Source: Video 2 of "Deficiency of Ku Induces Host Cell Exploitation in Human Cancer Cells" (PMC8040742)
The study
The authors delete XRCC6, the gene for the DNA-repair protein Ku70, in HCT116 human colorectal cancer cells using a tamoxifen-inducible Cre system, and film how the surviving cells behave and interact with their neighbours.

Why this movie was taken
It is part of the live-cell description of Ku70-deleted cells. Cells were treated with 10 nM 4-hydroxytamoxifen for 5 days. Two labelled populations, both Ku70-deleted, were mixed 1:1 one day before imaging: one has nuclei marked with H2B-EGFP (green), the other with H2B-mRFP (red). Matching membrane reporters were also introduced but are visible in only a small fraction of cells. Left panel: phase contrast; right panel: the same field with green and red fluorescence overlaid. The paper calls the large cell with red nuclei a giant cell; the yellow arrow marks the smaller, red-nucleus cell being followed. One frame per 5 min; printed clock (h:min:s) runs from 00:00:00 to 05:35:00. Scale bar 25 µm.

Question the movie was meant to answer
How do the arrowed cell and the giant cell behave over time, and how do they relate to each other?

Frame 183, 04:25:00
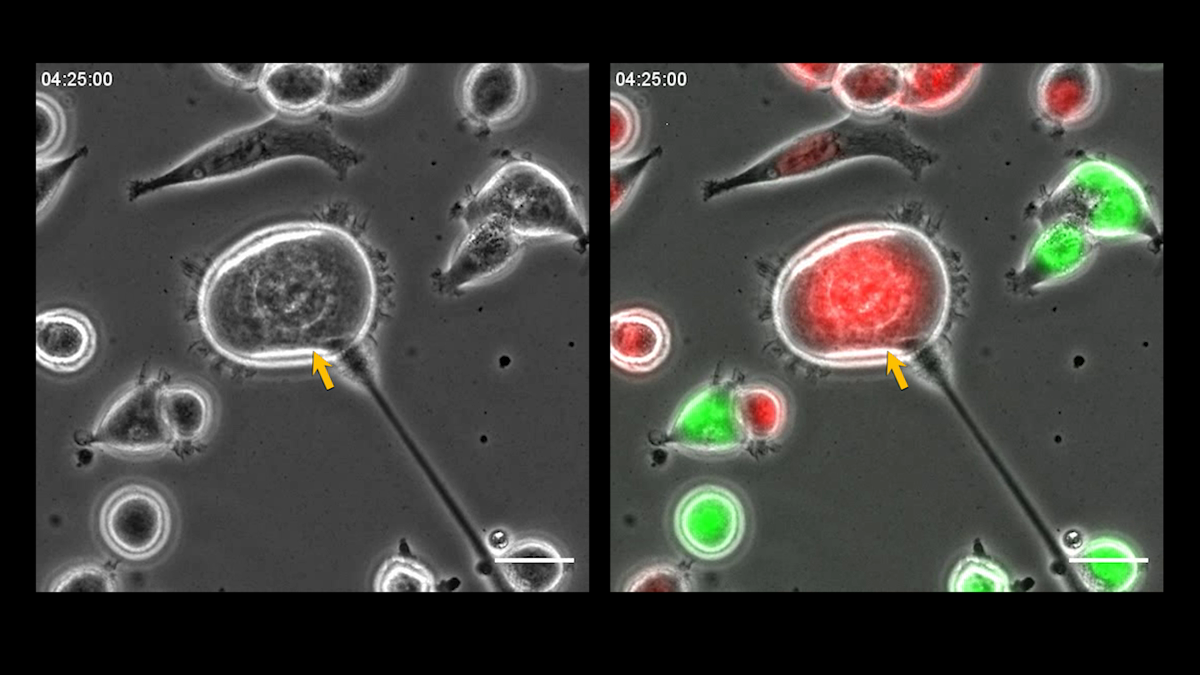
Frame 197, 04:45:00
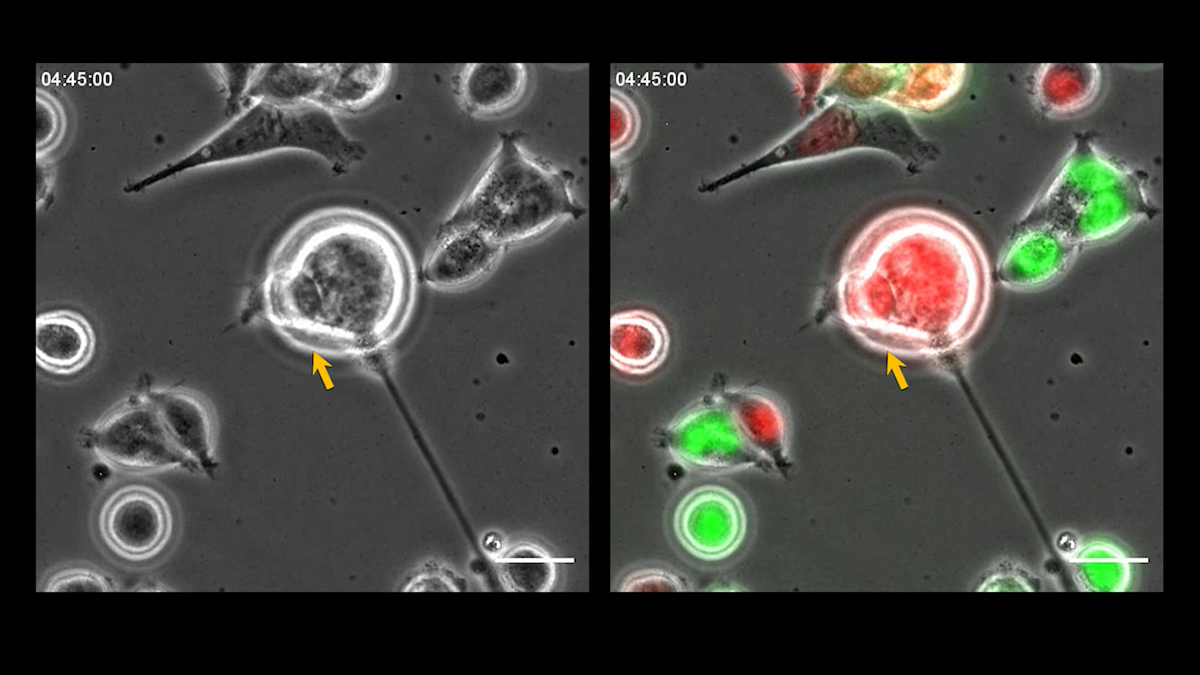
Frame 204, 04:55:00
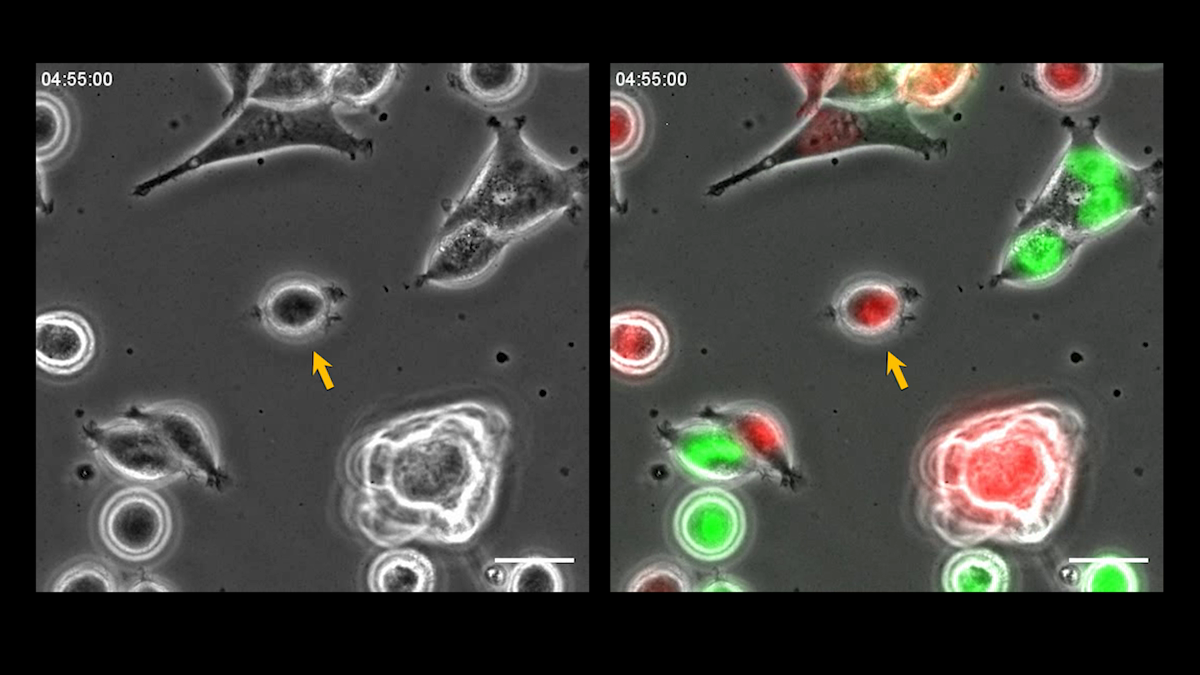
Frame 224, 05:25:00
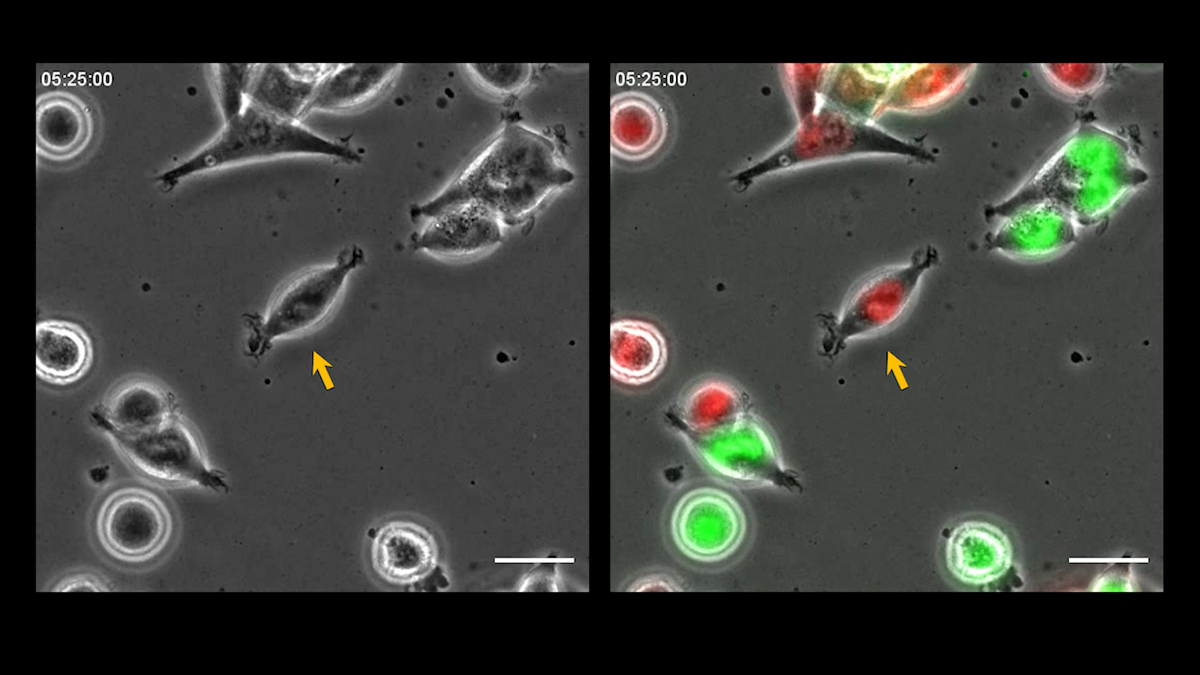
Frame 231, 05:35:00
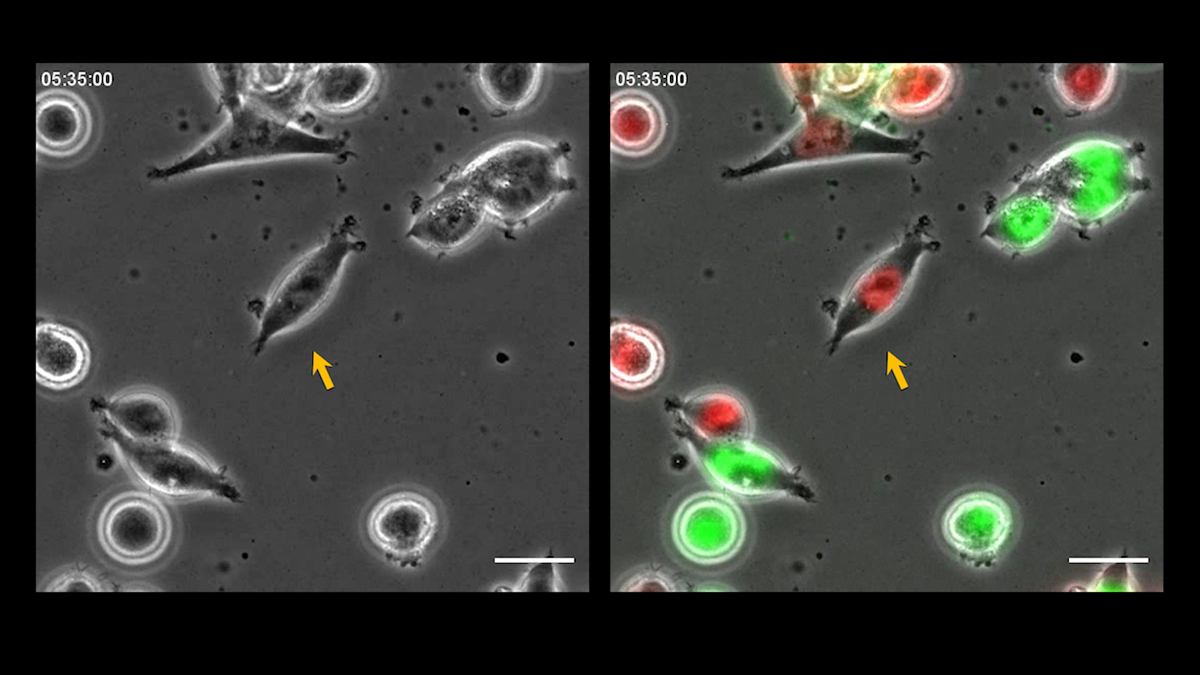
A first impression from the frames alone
Sudden rounding and detachment of the giant coincide with live release of the small cell. Seen: after hours of slow loss of spread area the giant is still oval at 04:35. It is nearly spherical with a separate bordered lobe at 04:45, and by 04:55 it has jumped about 55-60 µm, leaving the small cell attached with an intact nucleus. The small cell later spreads into a spindle. Known: live inner cells can leave entotic hosts. Inference: the small cell's release may depend on the giant losing adhesion and not on active exit. Alternatively, the small cell's push at the margin may trigger the collapse, or the giant may be starting to die. The order cannot be settled at 5 min intervals.

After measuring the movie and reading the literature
Small cell freed as giant rounds and detaches
In one filmed event, a small cancer cell came free as a giant cell, after shrinking for hours, rounded up and then floated off; two other small cells came free while their giant only pulled back, and a fourth left a host that stayed attached.

What speaks against the reader's idea comes first. Host detachment accompanied only 1 of 4 small-cell releases that I followed, from three hosts. In Movie 1 two cells came free from a giant that was pulling back but still attached. In Movie 4 one cell left a host that stayed on the dish. In Movie 7, in another cell line, a giant collapsed and its passenger was carried along. Detachment is thus neither generally needed nor sufficient. Whether it caused this release cannot be tested without intervention.

The event itself is real. The giant shrinks for hours, from about 74 to 46 um across one line. It is oval at 04:40 and nearly spherical at 04:45, when the small nucleus is bordered at its left edge. At 04:50 the small cell is outside; at 04:55 the giant is blebbing and has moved about 60 um. Drift and repeated frames do not explain this. The small cell later spreads, so it was alive.

Two points refine the first reading. Release is not simultaneous with the jump: emergence is one image earlier. And the giant accounts for most of the movement, with steps of about 17, 7 and 60 um, while the small cell stays within about 7 um. Yet between 04:45 and 04:50 the small cell moved outward about as far as the giant moved away, so active exit remains open. In Movie 1 both emerging cells stay in place while the giant recedes, but the first had travelled with the giant's edge beforehand. Free cells are also nearly still over such intervals. Staying put is therefore weak evidence for anchoring.

The source paper already reports this release, prints the key times in Fig. S2 and attributes it to host death. No death marker supports that, and emergence precedes visible blebbing in 3 of 3 releases from the two giants; but early dying could itself make the giant let go. Fig. 1C shows nuclei in hollows inside other giants of the same experiment, which argues against assuming that this cell lay beneath. Live release from entosis is known, as is rounding on partial loss of adhesion.

My judgement: withdrawal of the giant is the likeliest single account of this one event (about 45%), with host death and active exit at about 25% each. What the paper leaves out is the order and the relative motion, which is a small addition.

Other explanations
1. Host death releases the cell (paper's reading): about 25%. For: blebbing and floating at 04:55; Movie 1's giant blebs later. Against: emergence precedes visible blebbing in 3 of 3 releases from these two giants; red mean falls only 108, 101, 97, confounded by defocus. Early dying may cause the loss of adhesion, so this overlaps the best explanation. No death marker.
2. Active exit or push by the small cell: about 25%. For: it roams for hours, a process projects at 04:45, it moves about 7 um outward by 04:50, and the Movie 4 cell leaves an attached host. Against: the giant was shrinking long before.
3. Mitotic rounding of the giant: about 4%; no condensed chromosomes seen.
4. Drift, splice or repeated frames: about 1%.
Inside or beneath? Cannot tell from one focal plane with both nuclei red. Fig. 1C shows nuclei in dark hollows inside other giants of this experiment, which favours true enclosure in those cells.

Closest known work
Nearest: PMC8040742 (source, opened): same event and live release, attributed to host death. Left as new: only the order (emergence before blebbing) and the relative-motion measurements.
PMC10907354 (opened at passages): entosis review; 12-18% of internalised cells released alive. Same: live release. Differs: no host-detachment route in the passages read.
PMC5624876 (opened at passages): 4 of 13 inner MCF7 cells left the vacuole; release tentatively explained by absent junctions. Differs: no host detachment in the passages read.
PMC10165398 (opened at passages): partial loss of adhesion in HeLa gives rounding, retraction fibres and ERM activation within minutes. Same: rounding appearance. Differs: no inner cell.
Search only, not opened: PMC9102690, PMC11059358.

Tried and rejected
My first version said the small cell hardly moved and inferred that it was held to the dish: narrowed after checks (carried with the edge before release in Movie 1; about 7 um outward shift in Movie 2; neighbours equally still).
Automatic red-peak tracking of the small nucleus: locked onto the drawn arrow; with the arrow excluded it gives several peaks before 04:55, so 04:45 and 04:50 positions are by eye.
Separating the nuclei at 04:10-04:40: failed.
Giant area before 04:25: neighbours merge in the mask.
Registration on small strips: noisy.
Red loss as a death sign: confounded by defocus.
Movie 7 as a replicate: opposite outcome. Movie 4 as a replicate: host stays attached.

